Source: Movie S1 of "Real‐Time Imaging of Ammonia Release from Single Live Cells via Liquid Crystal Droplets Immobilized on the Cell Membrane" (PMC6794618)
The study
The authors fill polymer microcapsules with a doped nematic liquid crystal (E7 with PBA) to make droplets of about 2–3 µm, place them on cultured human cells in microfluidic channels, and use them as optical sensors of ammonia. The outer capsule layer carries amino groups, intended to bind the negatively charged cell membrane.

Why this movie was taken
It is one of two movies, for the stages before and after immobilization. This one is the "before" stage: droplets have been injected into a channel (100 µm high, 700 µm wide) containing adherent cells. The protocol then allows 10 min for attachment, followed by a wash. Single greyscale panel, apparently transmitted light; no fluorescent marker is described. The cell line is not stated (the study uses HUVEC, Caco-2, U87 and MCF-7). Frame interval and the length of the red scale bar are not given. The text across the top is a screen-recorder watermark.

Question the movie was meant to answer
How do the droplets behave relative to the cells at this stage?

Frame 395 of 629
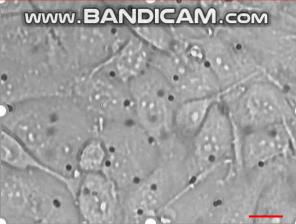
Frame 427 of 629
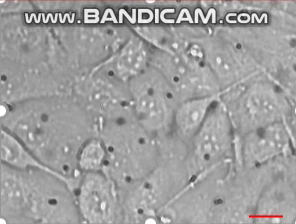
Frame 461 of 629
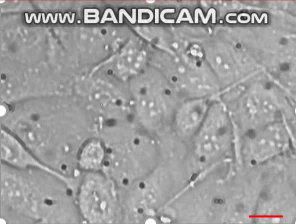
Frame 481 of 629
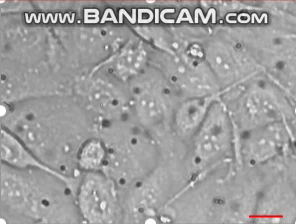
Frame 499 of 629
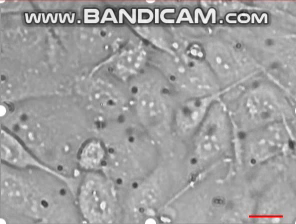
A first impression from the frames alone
Retained droplets pale and become ringed or striped while several still-travelling droplets stay solid and dark. Seen: from about frame 391 the doublet below the process becomes two pale-centred rings, and the process doublet turns faint and striped by about 480. The upper single and lower-end single also pale. Over the same frames the travelling lower-left doublet and the crisp single moving toward the lower central cells stay largely dark. Cell outlines darken meanwhile, so a focus change is likely (inference). A shared focus change would sort droplets by height, placing the retained set in a different layer from the movers, perhaps the lowest one. Some 'retained on cells' droplets could then rest on very thin lamellae, matrix or exposed channel floor, which matters for a sensor meant to sit on one cell. The rival reading is a liquid crystal texture change in surface-contacting droplets, which ammonia could cause (established by design, not shown here).

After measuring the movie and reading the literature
Low droplets pale when the focus probably shifts
Part-way through the movie all 11 stuck or slowly creeping sensor droplets that were measured turned paler while none of 7 fast ones did, most likely because the microscope focus moved and slow droplets lie lowest, not because of attachment or ammonia.

The movie shows liquid crystal sensor droplets drifting over cultured cells before attachment. The first reader saw that stopped droplets became pale and ringed late on while several travelling ones stayed dark, and suspected a focus change.

What cannot be tested comes first: there is no z-stack, polarizer view or membrane dye, so droplet height, liquid crystal state and what lies beneath a droplet are all inferred.

The contrasts named by the reader are real. But the dividing line is slow against fast, not stuck against moving. All 11 slow droplets measured (4 retained, 7 creeping) lost more than 10 grey levels of centre darkness between frames 347-395 and 481-515; none of 7 fast droplets did. One creeping droplet paled more than any retained one. The same measure found no slow droplet falling in two earlier comparisons, and no dependence on speed before or after this interval. True ringing is less general than paling: the centre became paler than the rim in only two singles, though one doublet looks ringed by eye.

A focus change is the best explanation. Cell texture in pixels that no droplet crosses changed about twice as much across this interval as in two earlier ones (3.01 against 1.42 and 1.44), and the picture jumped about a pixel vertically just before. Four of seven fast droplets darkened, as expected if focus moved up toward them; two were flat and one fell slightly. Because flow is slowest near a wall, slow droplets are probably the lowest. In Movie S2, refocusing alone turned 3 of 6 measured immobilised droplets clearly from bright-centred to dark; the other three were less clear or did not follow.

Some results fit less neatly. The paling steps are spread over frames 451-499, three droplets go on paling, and speed ranks the droplets only roughly. Continued focus drift or sinking could do this. A small ammonia-driven change cannot be excluded, but it would not explain why cells change and why fast droplets move the other way.

The idea that retained droplets rest on glass or thin cell edges is untested here. The paper's Methods already say a few droplets attached to the glass, and its readout uses crossed polarizers, so paling in bright field does not undermine it. Reading bead height from bright-field defocus is established.

Verdict: a sound observation with an ordinary optical cause, an artefact as far as the biology goes.

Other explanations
1. Liquid crystal texture change from ammonia or surface contact as main cause, about 4%. For: slow droplets are near cells, the sensor is built to change, and the steps are spread over 451-499. Against: 7 of 7 creeping droplets change too, cell pixels change, 4 of 7 fast ones change oppositely. Not tested: needs polarizers. 2. Adhesion as such, about 1%: 7 of 7 creeping droplets pale. 3. Selection or tracking error, about 2%: droplets were hand-picked and may not be independent; against, 11/11 v 0/7 and flat null windows. 4. Compression or display scaling, about 1%: mean intensity nearly constant, 160.8 to 160.2. 5. Sinking or continuing focus drift: likely adds to the late fall in 3 of 11; cannot be separated.

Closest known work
Nearest opened: PMC9246883 (passages): bright-field defocus patterns of 3 µm beads give height and flow in microchannels. Same: appearance encodes height, joined with velocity. Differs: calibrated polystyrene beads, no cells. PMC9719552 (passages): bright-field sharpness of 3 µm particles gives distance from a substrate after a focus sweep; magnetic beads, calibrated. PMC6794618 (source, opened): some droplets attach to glass. Search results only, not opened: PMC4557086, PMC8954150, PMC10158717. Left as new: nothing biological; only that this particular movie contains an unremarked focus shift.

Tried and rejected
Automatic linking rejected: cell granules made many false tracks. An automatic S2 droplet count was also rejected: most of its 78 detections were cell texture, so the S2 count rests on hand-picked droplets. Of 9 S2 points in that segment, 3 were background; of the 6 droplets, centre darkness from frame 240 to 290 went -8 to 50, 5 to 50 and 7 to 49, one went 28 to 41 (6 to 48 with a fixed centre), one 72 to 63, and one beneath the watermark 29 to 24. One clear case (136,239) depends on recentring: 33 to 57 with a fixed centre. Whole-box sharpness was contaminated by passing droplets, and the first cell projection had a weak null (3.88 v 3.10); replaced by the droplet-free mask. 'Retained v travelling' as the dividing line was rejected. My earlier wording, that the paling is simultaneous and generally ringed, was narrowed after a check.

